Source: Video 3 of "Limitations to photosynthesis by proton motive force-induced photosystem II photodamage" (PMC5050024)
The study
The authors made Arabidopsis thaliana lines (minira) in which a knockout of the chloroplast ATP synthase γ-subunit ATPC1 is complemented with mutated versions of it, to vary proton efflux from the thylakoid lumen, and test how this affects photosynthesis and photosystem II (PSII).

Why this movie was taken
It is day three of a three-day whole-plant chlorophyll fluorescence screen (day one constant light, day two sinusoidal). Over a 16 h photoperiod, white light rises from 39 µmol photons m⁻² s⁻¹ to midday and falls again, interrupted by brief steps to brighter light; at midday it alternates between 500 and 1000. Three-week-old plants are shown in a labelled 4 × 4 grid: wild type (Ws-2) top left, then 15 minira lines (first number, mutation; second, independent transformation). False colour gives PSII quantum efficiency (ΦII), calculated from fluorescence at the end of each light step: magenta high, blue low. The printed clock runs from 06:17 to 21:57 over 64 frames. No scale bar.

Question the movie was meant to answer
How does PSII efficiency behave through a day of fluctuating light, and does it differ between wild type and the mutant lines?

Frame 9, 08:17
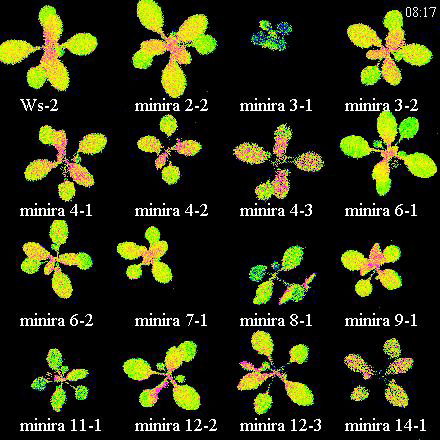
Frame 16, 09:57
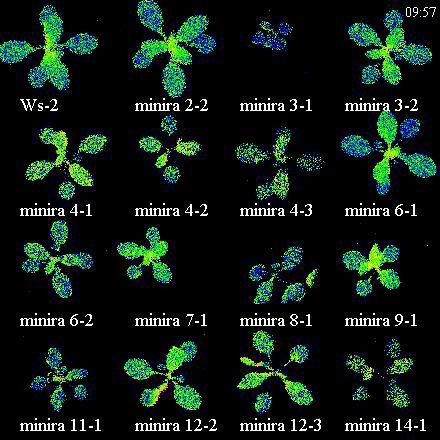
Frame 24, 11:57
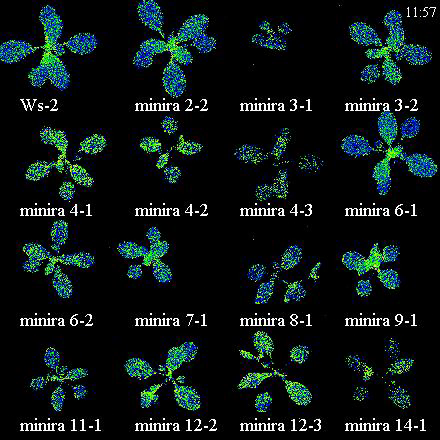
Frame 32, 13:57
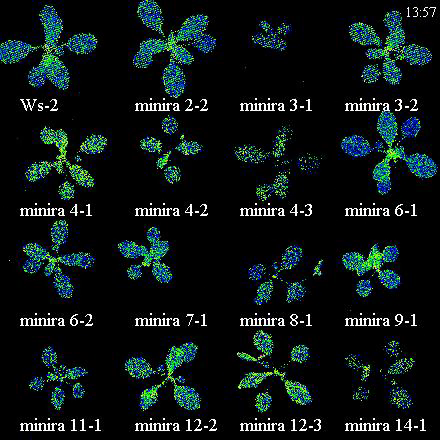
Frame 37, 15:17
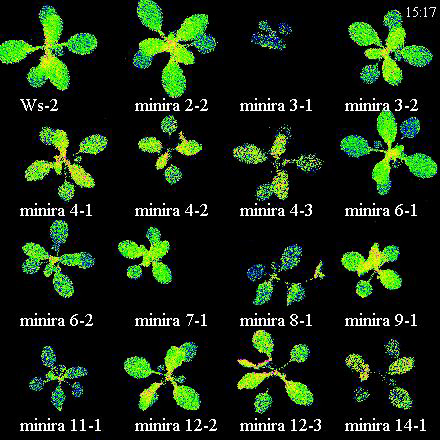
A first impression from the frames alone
Wild-type PSII is more efficient in the evening than in the morning at matched steps of the light programme. Seen: frames paired in mirror order around midday do not match. Wild-type ΦII is higher in the evening member: 07:27 versus 20:57, 07:57 versus 20:27, 08:27 versus 19:57, 08:17 versus 19:47 and 09:47 versus 18:17. This holds for both bright and dimmer phases. Assumption: the light programme is symmetric, so the nth step from the start has the same light as the nth from the end. The background says light rises and falls but does not give each step. Established: carbon-fixation enzymes, stomata and ATP synthase redox state change after the night, and qI should push the other way, lowering the evening. Inference: electron sinks or ATP synthase are better activated by evening, or a clock sets capacity. The notes compared dawn with dusk but never tested the whole loop.

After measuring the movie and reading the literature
Evening leaves handle brief bright light slightly better
On one fluctuating-light day, 14 of 14 mildly affected or normal plants (14 of 16 in all) were a few percent more efficient during brief bright light in the evening than at the same light in the morning, but not at the dimmest steps and not on the smooth-light day; the cause is untested.

First, what could not be tested: the cause. The fluctuating programme was run once, on day 3, with no gas exchange, no matched proton-conductivity data and no shifted clock. The mutant traces in Fig 2-figsupp 3-15 were not opened.

The reader's observation is real but narrower than stated. The published light table shows that all five frame pairs have equal programmed light and step length. A hue index, which tracks the paper's wild-type values with slope about 1.1, is higher in the evening by about 0.02, or 3-5%, on 8-minute bright steps of 246-506 µmol in wild type. The gain on 18-minute dim steps is about 0.01 or less at most lights and unresolved in one of the reader's own pairs (333 dim). Noon frames at equal light show no difference. The bright-step mean is positive in 14 of 14 non-severe lines (13 of 14 on shared pixels; 14 of 16 with the two severe ones), but the dim-step mean in only 9 of 14. At 39-80 µmol all 14 lines are lower in the evening, wild type negligibly. So "evening is better" is not general.

The gain appears in neither other ΦII movie. On the smooth day evening is lower at low light in 13 of 14 lines and level at higher light; under constant 100 µmol wild type is flat. This argues against a general clock-set rise, but not against one visible only on abrupt bright steps.

Light history is the best-supported class, by inference: incompletely induced or acclimated leaves in the morning, and lasting quenching at the dimmest evening steps. The gain shrinks with step length at 333 and about 410 µmol but not at 250, and step length is confounded with day. Acclimation over days is a strong alternative: day 3 morning already exceeds day 2 evening by 0.03-0.06 at 333 µmol and above in 14 of 14 lines.

The quenching data are mixed. Wild-type qE in the figure is lower in the evening at higher electron flow (by eye). Yet in the movies qI is higher in the evening in 15 of 16 lines at 246 and 333, mixed at 420-506, and lower in nearly all only from 667 up. The reader's expectation about qI is therefore right at moderate light, and the gain occurs despite it.

The paper plots wild-type replicate means with the same small excess (163→167, 185→193, 203→211 by eye) without comment in the passages read. The nearest opened paper reports hysteresis over minutes; others report the opposite afternoon decline. This is a small, probably ordinary light-history effect. A decisive test would repeat the fluctuating day and shift it by six hours, with gas exchange.

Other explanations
(a) Multi-day acclimation to stronger light after growth at 100 µmol (about 0.3, counted inside the class above). For: day 3 MORNING already exceeds day 2 evening by +0.03 to +0.06 at 333 µmol and above in 14/14 lines. Against: no gain within day 2 at high light. Not separable, since the fluctuating programme is confounded with day.
(b) Circadian or time-of-day capacity (about 0.1). Against: no evening rise on days 1 and 2. Not excluded for abrupt bright steps.
(c) ATP synthase redox state after the night (about 0.1). For: wild-type qE lower despite higher LEF (figure). Against: the paper calls synthase activity roughly constant within a line. The two severe lines lack the gain but are too damaged to decide.
(d) Leaf angle or growth (about 0.1). Wild-type coloured area rises about 5-7% by evening; shared pixels and outer blades keep the effect, while the centre does not show it at dim light.
(e) Unequal delivered light (<0.1). Logs absent; day 2 shows no such offset.
(f) Display or compression artefact (<0.05). The separately plotted LEF agrees.

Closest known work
Nearest opened: PMC12312291 (passages), Arabidopsis fluorescence hysteresis between rising and falling light, periods up to 8 min, from delayed NPQ. Same: different response at equal light by history. Differs: minutes, not a day. Left as new: a small morning-evening difference over a 16 h day, in ΦII, opposite in sign at bright and dimmest steps, in one experiment.
PMC10628437 (opened): slower induction and lower uptake in the AFTERNOON in tropical species; cites Arabidopsis declining under constant conditions. Opposite direction, gas exchange.
PMC8621556 (opened): late-afternoon stomatal closure lowers PSII electron flow under fluctuating light in mulberry. Opposite direction.
PMC10034362 (opened by keywords, no time-of-day passage; abstract): acclimation to light takes days; supports rival (a).
PMC7064922, PMC5566890 (abstracts only): induction lag. PMC5841698 not available. Cruz et al. 2016, the imaging paper, was not found, so its plots are unchecked.

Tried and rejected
Mispairing of dim with bright steps: the pairs are right. Time of day alone: no evening gain on days 1 and 2. Changing pixels and leaf position: effect kept on shared pixels (13/14) and outer blades. Clean step-length law: fails near 250 µmol. A general fall in qI or qE as the cause: rejected as a general statement, since qI is higher in the evening in 15/16 lines at 246 and 333. My earlier statement that the reader's qI assumption was wrong at bright steps is withdrawn. Steps above about 700 µmol were not used because noise and lost pixels exceed the effect.

